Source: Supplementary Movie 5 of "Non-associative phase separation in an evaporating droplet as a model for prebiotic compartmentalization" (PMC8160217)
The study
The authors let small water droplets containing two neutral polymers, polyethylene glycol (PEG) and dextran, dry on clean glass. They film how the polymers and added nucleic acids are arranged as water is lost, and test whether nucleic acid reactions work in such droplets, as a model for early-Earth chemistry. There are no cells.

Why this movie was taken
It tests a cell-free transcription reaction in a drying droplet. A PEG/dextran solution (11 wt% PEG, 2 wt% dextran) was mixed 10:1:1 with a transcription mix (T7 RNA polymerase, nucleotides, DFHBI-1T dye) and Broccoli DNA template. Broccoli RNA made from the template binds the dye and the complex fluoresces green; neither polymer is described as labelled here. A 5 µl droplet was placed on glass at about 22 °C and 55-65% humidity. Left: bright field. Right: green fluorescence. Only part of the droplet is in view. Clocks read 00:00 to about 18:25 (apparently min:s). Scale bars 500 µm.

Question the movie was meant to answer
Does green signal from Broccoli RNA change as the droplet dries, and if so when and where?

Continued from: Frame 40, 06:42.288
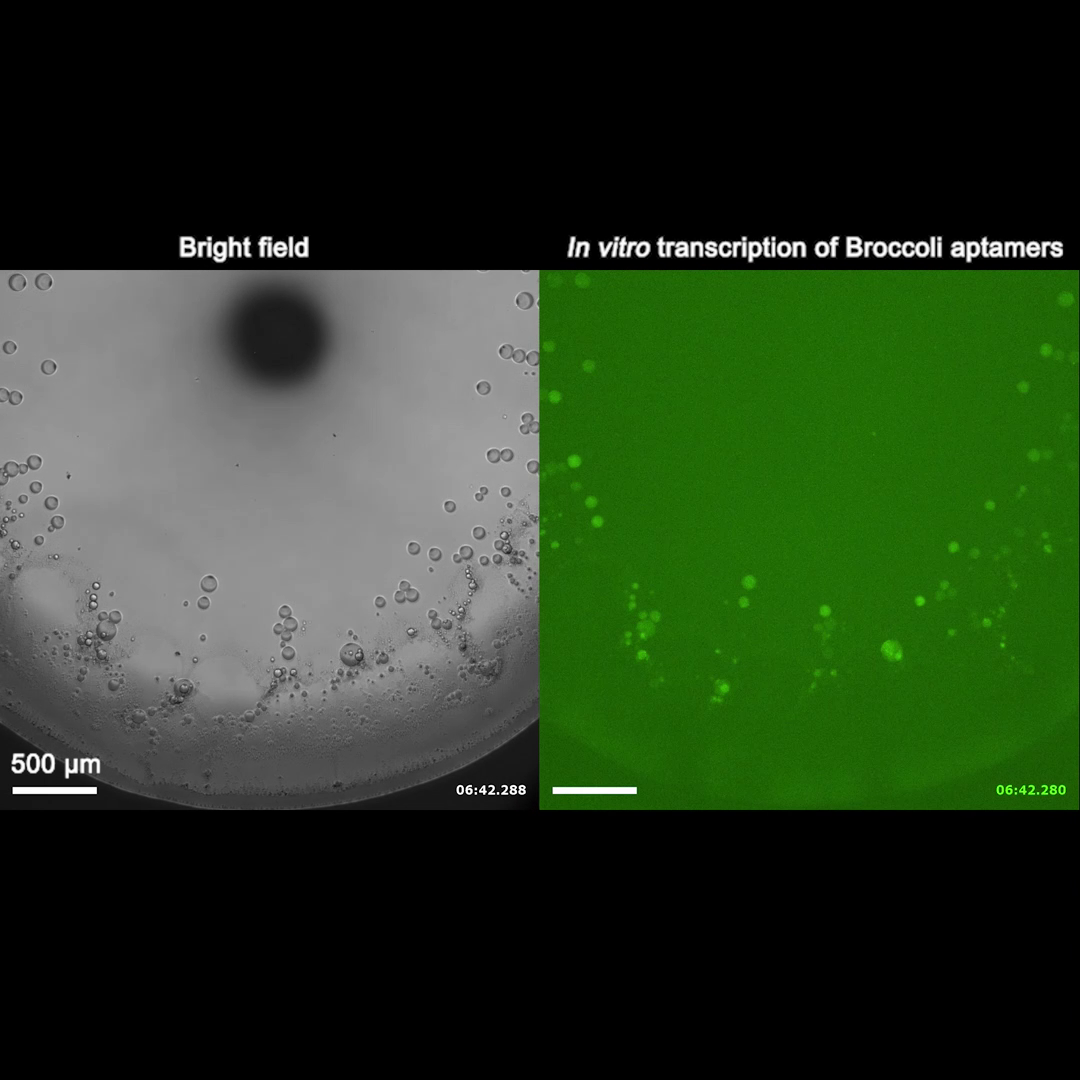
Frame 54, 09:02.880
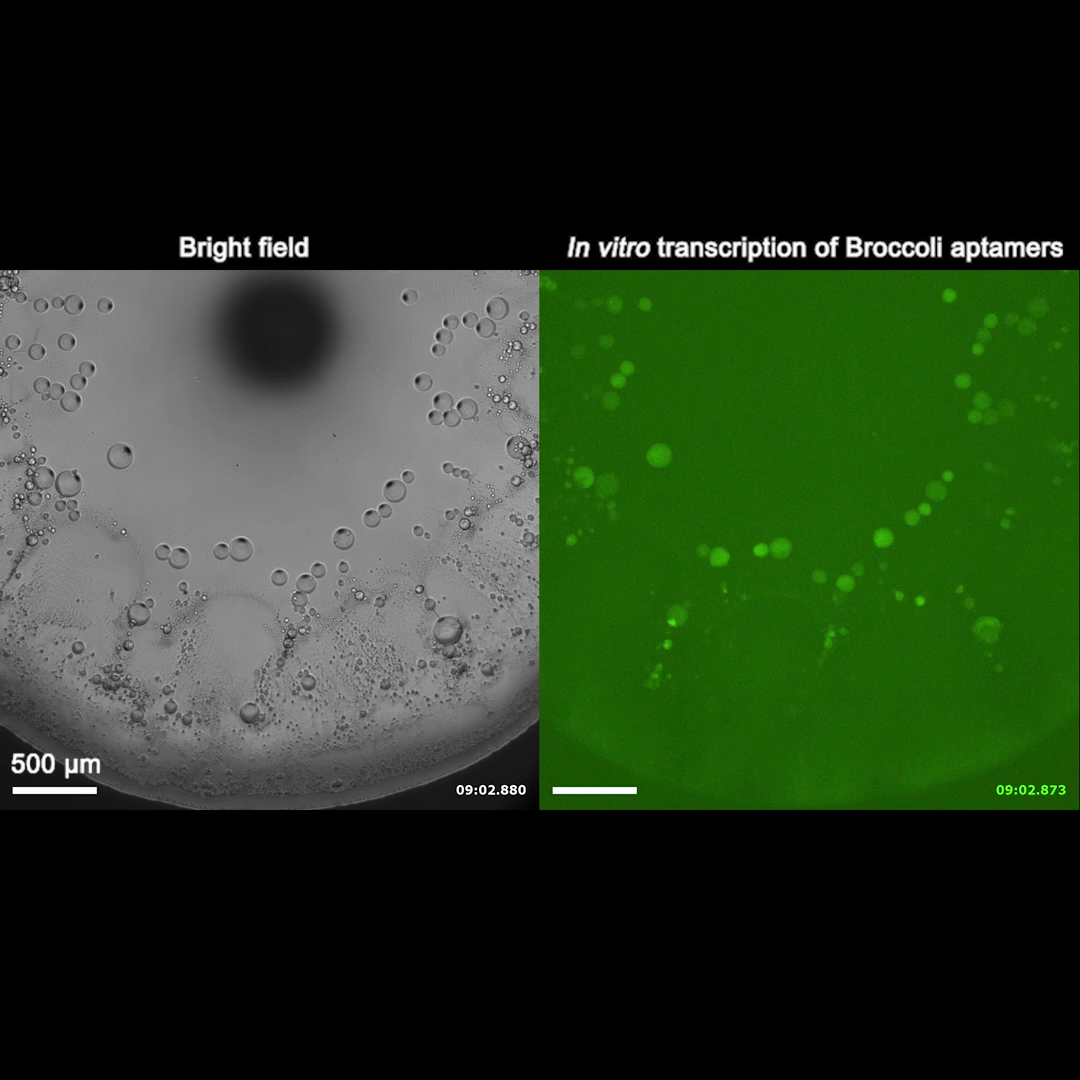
The demixed drops complete their main inward journey and then stall in an arc around the still-mixed centre. One large drop travels about 660 µm inward, covering over 80% of that by 07:52 and almost nothing after about 08:40; its neighbours slow too, while debris stays fixed. The drive probably weakens away from the rim, where gradients in composition and surface tension should be shallower. Some drops reach 150-180 µm, probably by fusion. Behind them, the margin's lobes extend roughly 350 µm inward. Their sharp, rounded outlines favour fingering of a polymer-rich phase, although convection remains possible.

Green signal stays in the arc's drops, while the lobes show little. Some large drops near the contact line lack detectable signal, so they may belong to another phase or contain less RNA or dye. The diffuse band along the contact line keeps brightening, from about 8% to 13-15% above bare glass; RNA or free dye concentrating in this fastest-drying region could explain it. Whole-field brightness dips around 07:52 and recovers by 08:12, including over bare glass, so this is not RNA. Drops occupy more fluorescent area, but drops of equal size do not brighten, so retention and fusion can explain it without new transcription.

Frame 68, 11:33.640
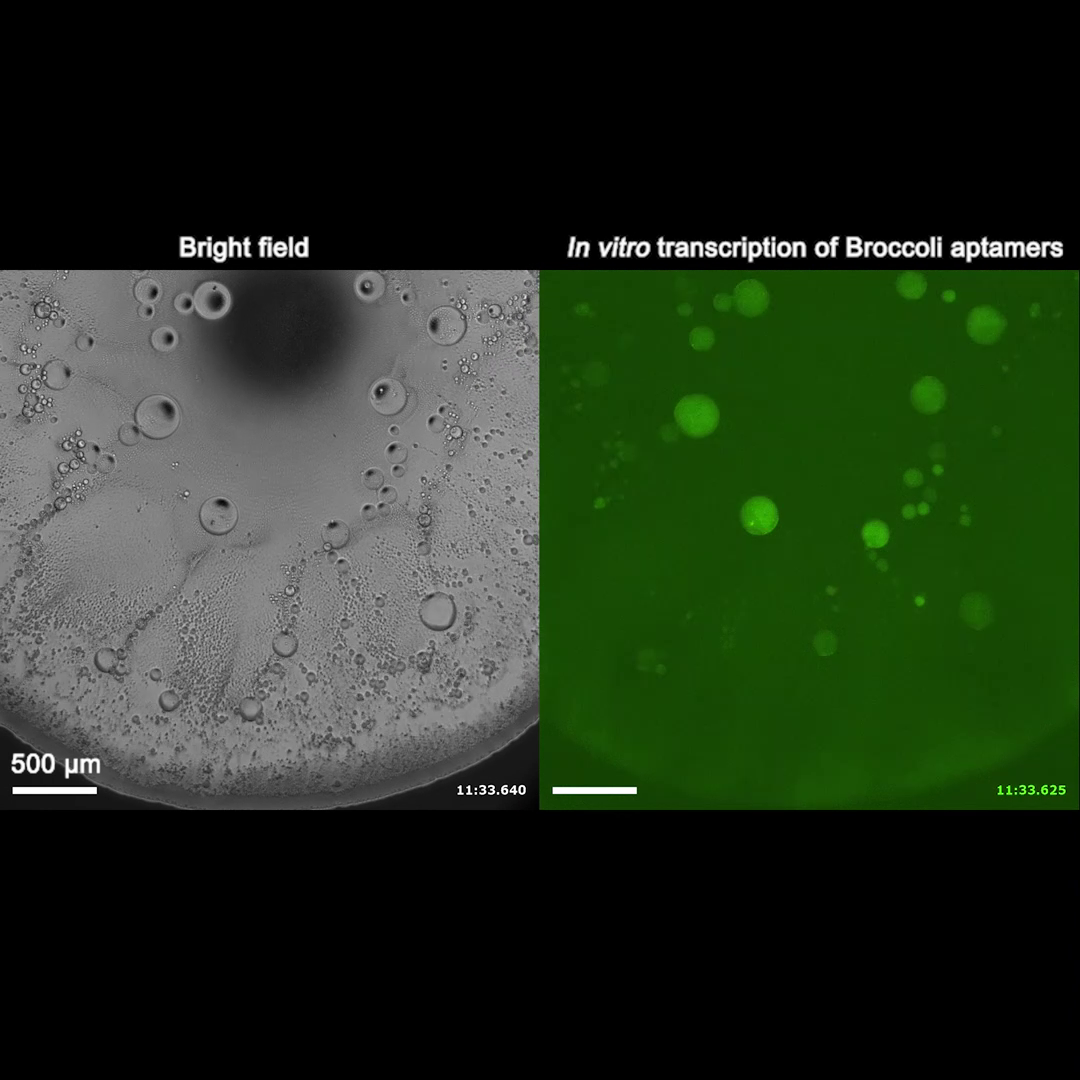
The stalled drops now mainly grow by fusion. Along the arc nearest the visible contact line, two touching pairs merge by about 09:23 and 09:53; the products meet by 11:13 and form one drop roughly 230 µm wide by 11:33. It moves about 150 µm inward in that last step, and another large drop travels about 300 µm over the interval, so the earlier stall was not final. Larger drops probably migrate faster in composition gradients. Several smaller unfused drops barely move. The margin's lobes advance by about 300 µm and fill with fine droplets, probably a second round of demixing as water loss continues.

Green signal persists through fusion, so Broccoli RNA or dye is retained and pooled. Background brightens around 09:53-10:33, then dims, even over bare glass, raising contrast without necessarily more RNA. Small unfused drops show no clear gain in brightness, which argues against strong new synthesis there, though slow transcription balanced by bleaching remains possible. Several marginal spots fade.

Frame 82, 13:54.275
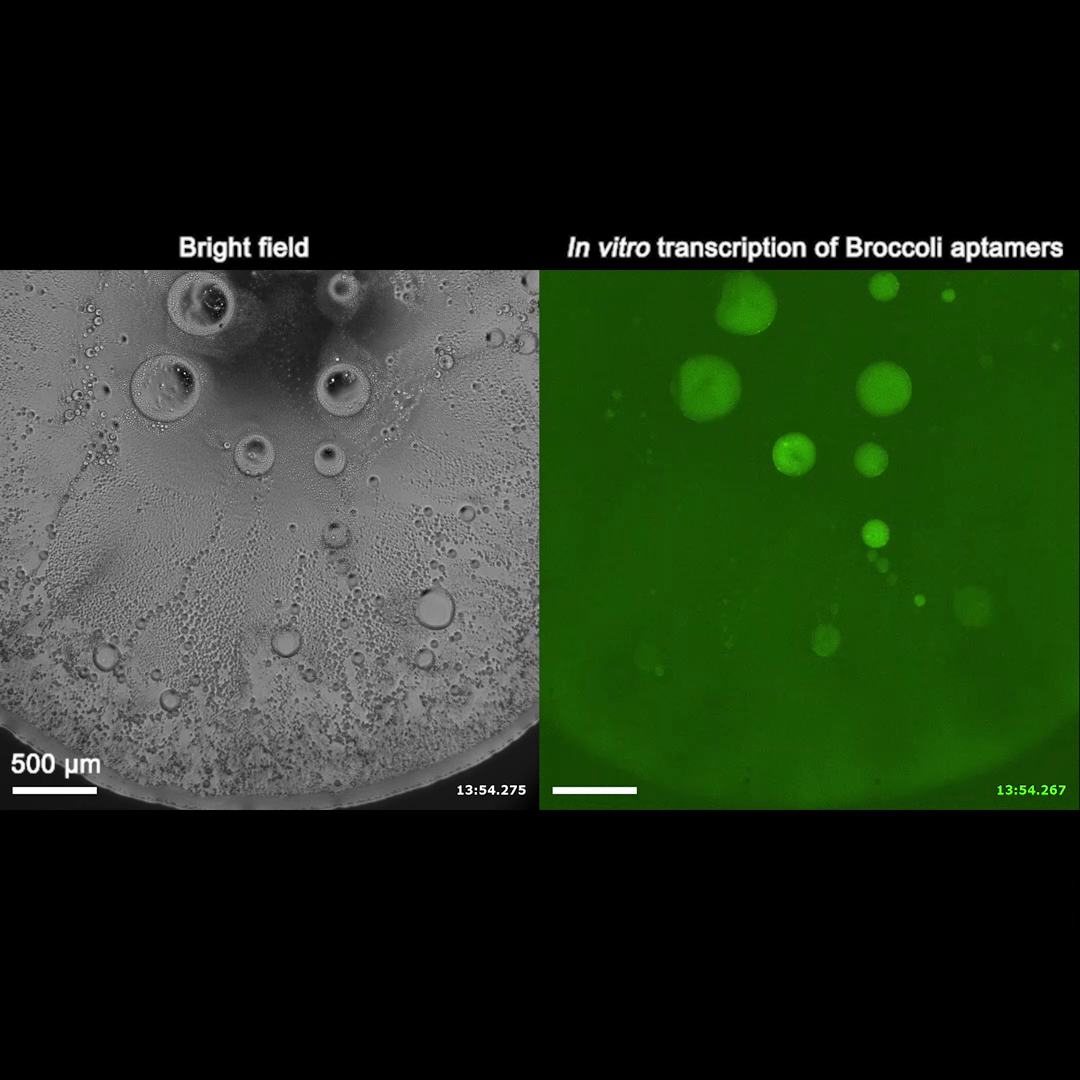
Demixing now reaches the droplet's centre while the large drops converge there and fuse. Two large drops on one side merge between about 12:23 and 12:43, giving one roughly 320 µm wide. Several smaller drops nearby collapse into one of about 200 µm by 13:04, which then moves inward, and another travels about 420 µm. Two equally large or larger bodies form on the opposite side. Yet a drop of about 165 µm and a marginal one of about 230 µm barely move, so size alone does not set migration; they may be pinned to the glass. Fine droplets spread inward: a faint speckle reaches the central region by about 12:15 and coarsens until the whole formerly smooth centre is grainy by 13:34, probably because water loss has taken it past its demixing point too.

Broccoli RNA or dye is pooled by fusion, but the merged drops are not clearly brighter; the largest look dimmer and uneven, possibly from mixing with dimmer partners. The larger stationary drop gains at most about 10% above its surroundings without growing, close to measurement scatter, and small stationary drops stay level, so strong new transcription remains unsupported.

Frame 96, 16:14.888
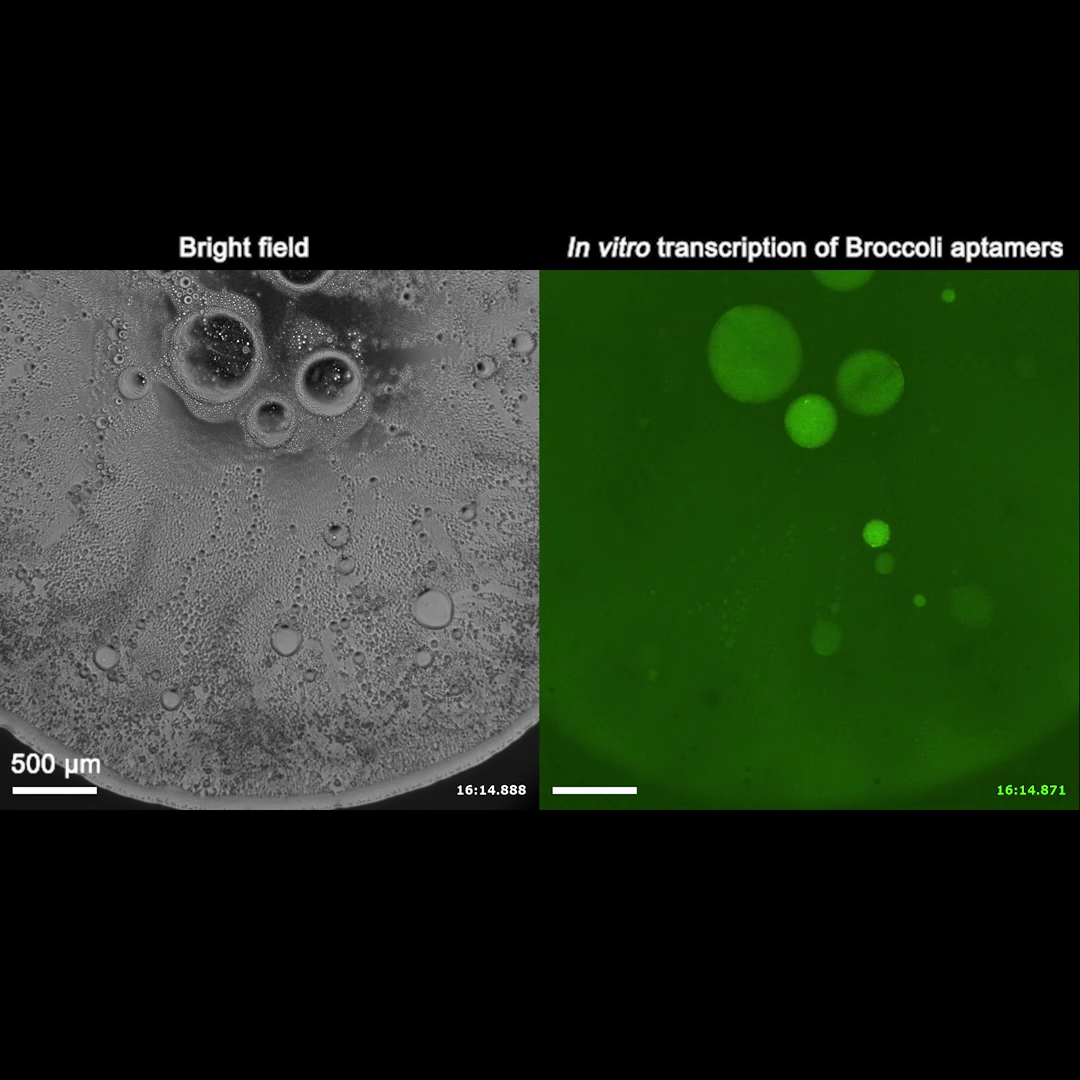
The large drops collect at the droplet's centre, where fusion now dominates. Between 14:44 and 14:54 two touching pairs merge, giving drops about 560 µm and 300 µm wide, which then barely move. The bigger one keeps roughly its parents' combined area, wider than a sphere of their combined volume, so it is probably flattened in the thinning liquid. Fusion therefore probably no longer deepens these drops much, unlike earlier. A faint drop travels several hundred micrometres inward, and by 15:34 has joined a brighter one. Fine droplets gather around the merged drops, while marginal drops stay fixed, probably pinned.

Broccoli RNA or dye is pooled without brightening in the fused drops. The drop that absorbed the faint partner turns uneven and about a third dimmer, directly supporting dilution by mixing. The isolated stationary drop, however, now brightens steadily above its surroundings, by roughly 15% at constant area, while two smaller stationary drops do not, so a change in lamp or display cannot explain it. New Broccoli RNA there is possible; uptake of RNA or dye from outside, or brighter dye in denser liquid, is too. Signal outside the drops also climbs relative to bare glass, and a few marginal drops begin to look dark against it.

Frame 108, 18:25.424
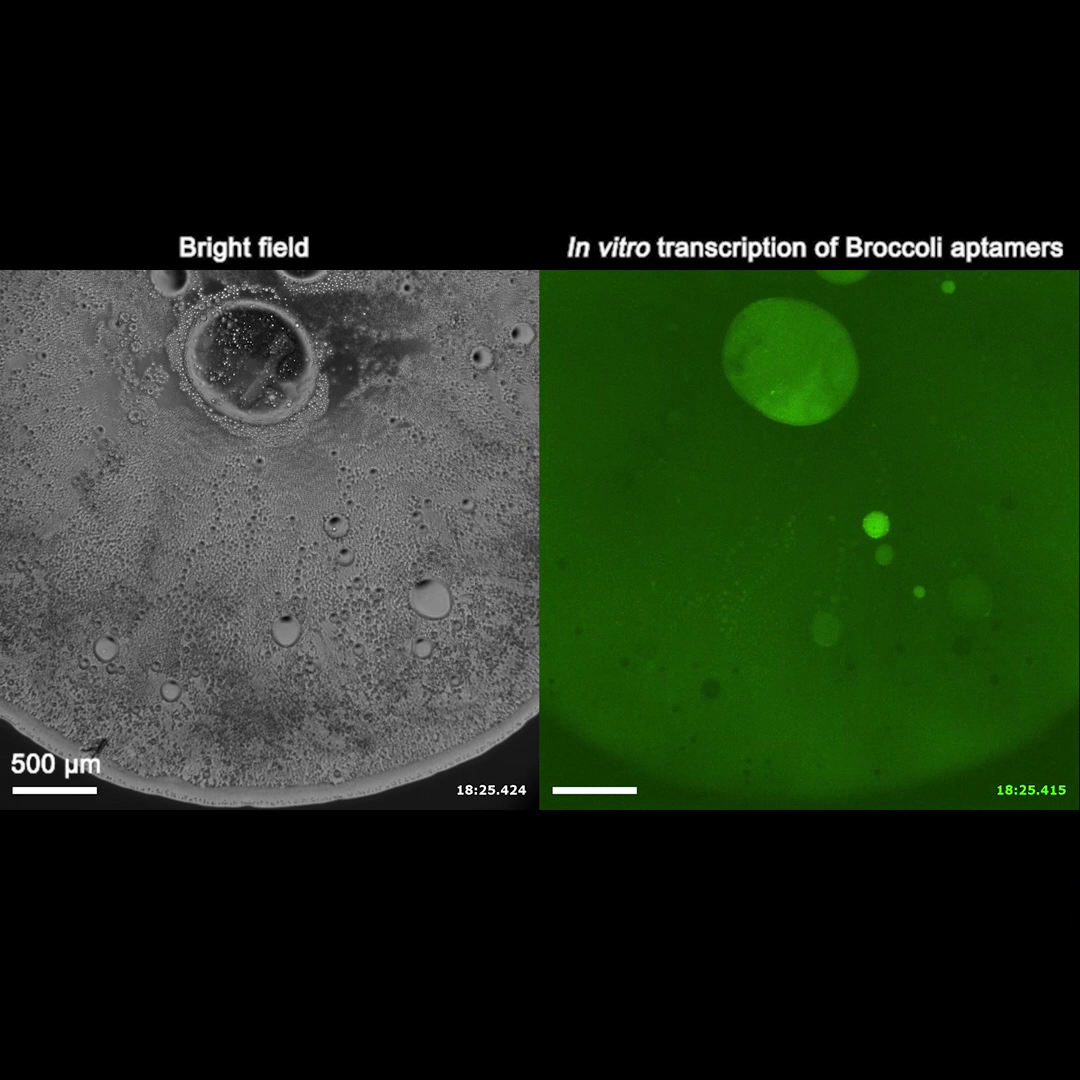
The central drops finish merging in several steps. By 16:55 the small bright drop has fused with its dimmer neighbour; by 17:05 the largest has absorbed a faint drop beside it; and by 17:15 the two products have joined, forming one drop that settles at roughly 720 by 830 µm. It again keeps about its parents' combined area, as a flattened drop would. It rounds up within about 20 seconds, then stops short of a circle, so drying has probably made it viscous or the glass pins it. Fine droplets crowd around it, while marginal drops stay put.

Broccoli RNA or dye mixes slowly after fusion: the first product has a sharply divided bright and dim half, the absorbed faint drop remains as a darker patch, and a brighter region persists at 18:25. Viscous dextran-rich liquid probably slows diffusion. More marginal drops now look dark, because signal around them has risen to nearly 40% above bare glass. The isolated bright drop gains another 15% or so at constant area, about 40% since 11:43, while two smaller stationary drops stay level. Local transcription could explain this gain, but so could uptake of RNA or dye, or dye slowed by thick polymer: free dye of this type is dark because it twists within picoseconds (PMC8016939). Controls without template or polymerase are needed.

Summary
A droplet containing a cell-free transcription reaction loses water, which concentrates its PEG and dextran until they demix. T7 RNA polymerase would copy the template into Broccoli RNA, which fluoresces once folded and bound to dye. At 00:00 the droplet is mixed and signal is nearly even; it then spreads over the glass. By about 0:40 demixed drops appear beside the contact line, where water loss is probably fastest. They are probably dextran-rich, and from about 1:50 many hold green signal. They move inward past stationary debris, some by nearly a millimetre, probably driven by surface-tension or composition gradients, and coarsen. From about 5:50 the margin forms lobes, later filled with fine droplets. Visible fusion dominates from about 9:20. The centre demixes from about 12:15, and by 17:15 the large drops there have merged into one, finally about 720 by 830 µm. Fluorescent material is thus gathered from the margin, carried inward and pooled, while some marginal drops stay put, probably pinned.

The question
Green signal changes from nearly even (00:00) to faint spots in drops near the rim (from about 1:50), stronger contrast (06:42), large bright drops farther inward (11:33) and one central pool plus a few isolated drops (18:25). The movie answers when and where clearly, but whether Broccoli RNA was newly made only partly. Until about 10:00 drops of equal size do not brighten, so partitioning, fusion into deeper drops and falling background can explain the growing contrast. Later, one isolated drop gains about 40% above its surroundings at constant area (11:43 to 18:25), while two smaller stationary drops stay level and several faint ones fade. That gain fits local transcription, but also uptake of RNA or dye, or brighter dye in concentrated polymer. In the study's companion movie with ready-made Broccoli RNA, the droplet stands out from the glass from the start, so the even start here fits little RNA at first, although display settings may differ. Controls lacking template or polymerase, plus total RNA measured over time, would decide.

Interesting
Similar-sized drops differ in brightness and in how they change: one gains, others stay level or fade. Early drops may capture most template, enzyme or RNA, leaving later ones poor. The difference is clear, the cause uncertain. Label dextran, template and RNA separately and track each drop from birth.

Fused drops stay unevenly bright: a sharp divide from 16:55, a darker patch where a faint drop joined at 17:05, and a brighter region at 18:25. Viscous, concentrated polymer may slow RNA diffusion, which could also slow transcription. I am fairly confident of slow mixing, less so of viscosity as its cause, since uneven depth could contribute. Photobleaching recovery at set water contents would test it.

Signal outside the drops also rises late. A band beside the contact line brightens from about 4:30, and after about 14:00 the wider margin climbs from about 15% to nearly 40% above bare glass, so that some marginal drops look dark. RNA or free dye may remain in the PEG-rich liquid, with the dark drops excluding it, or free dye may glow more in thick polymer. Confidence is low. Dye without template, with labelled PEG and dextran, would separate these.

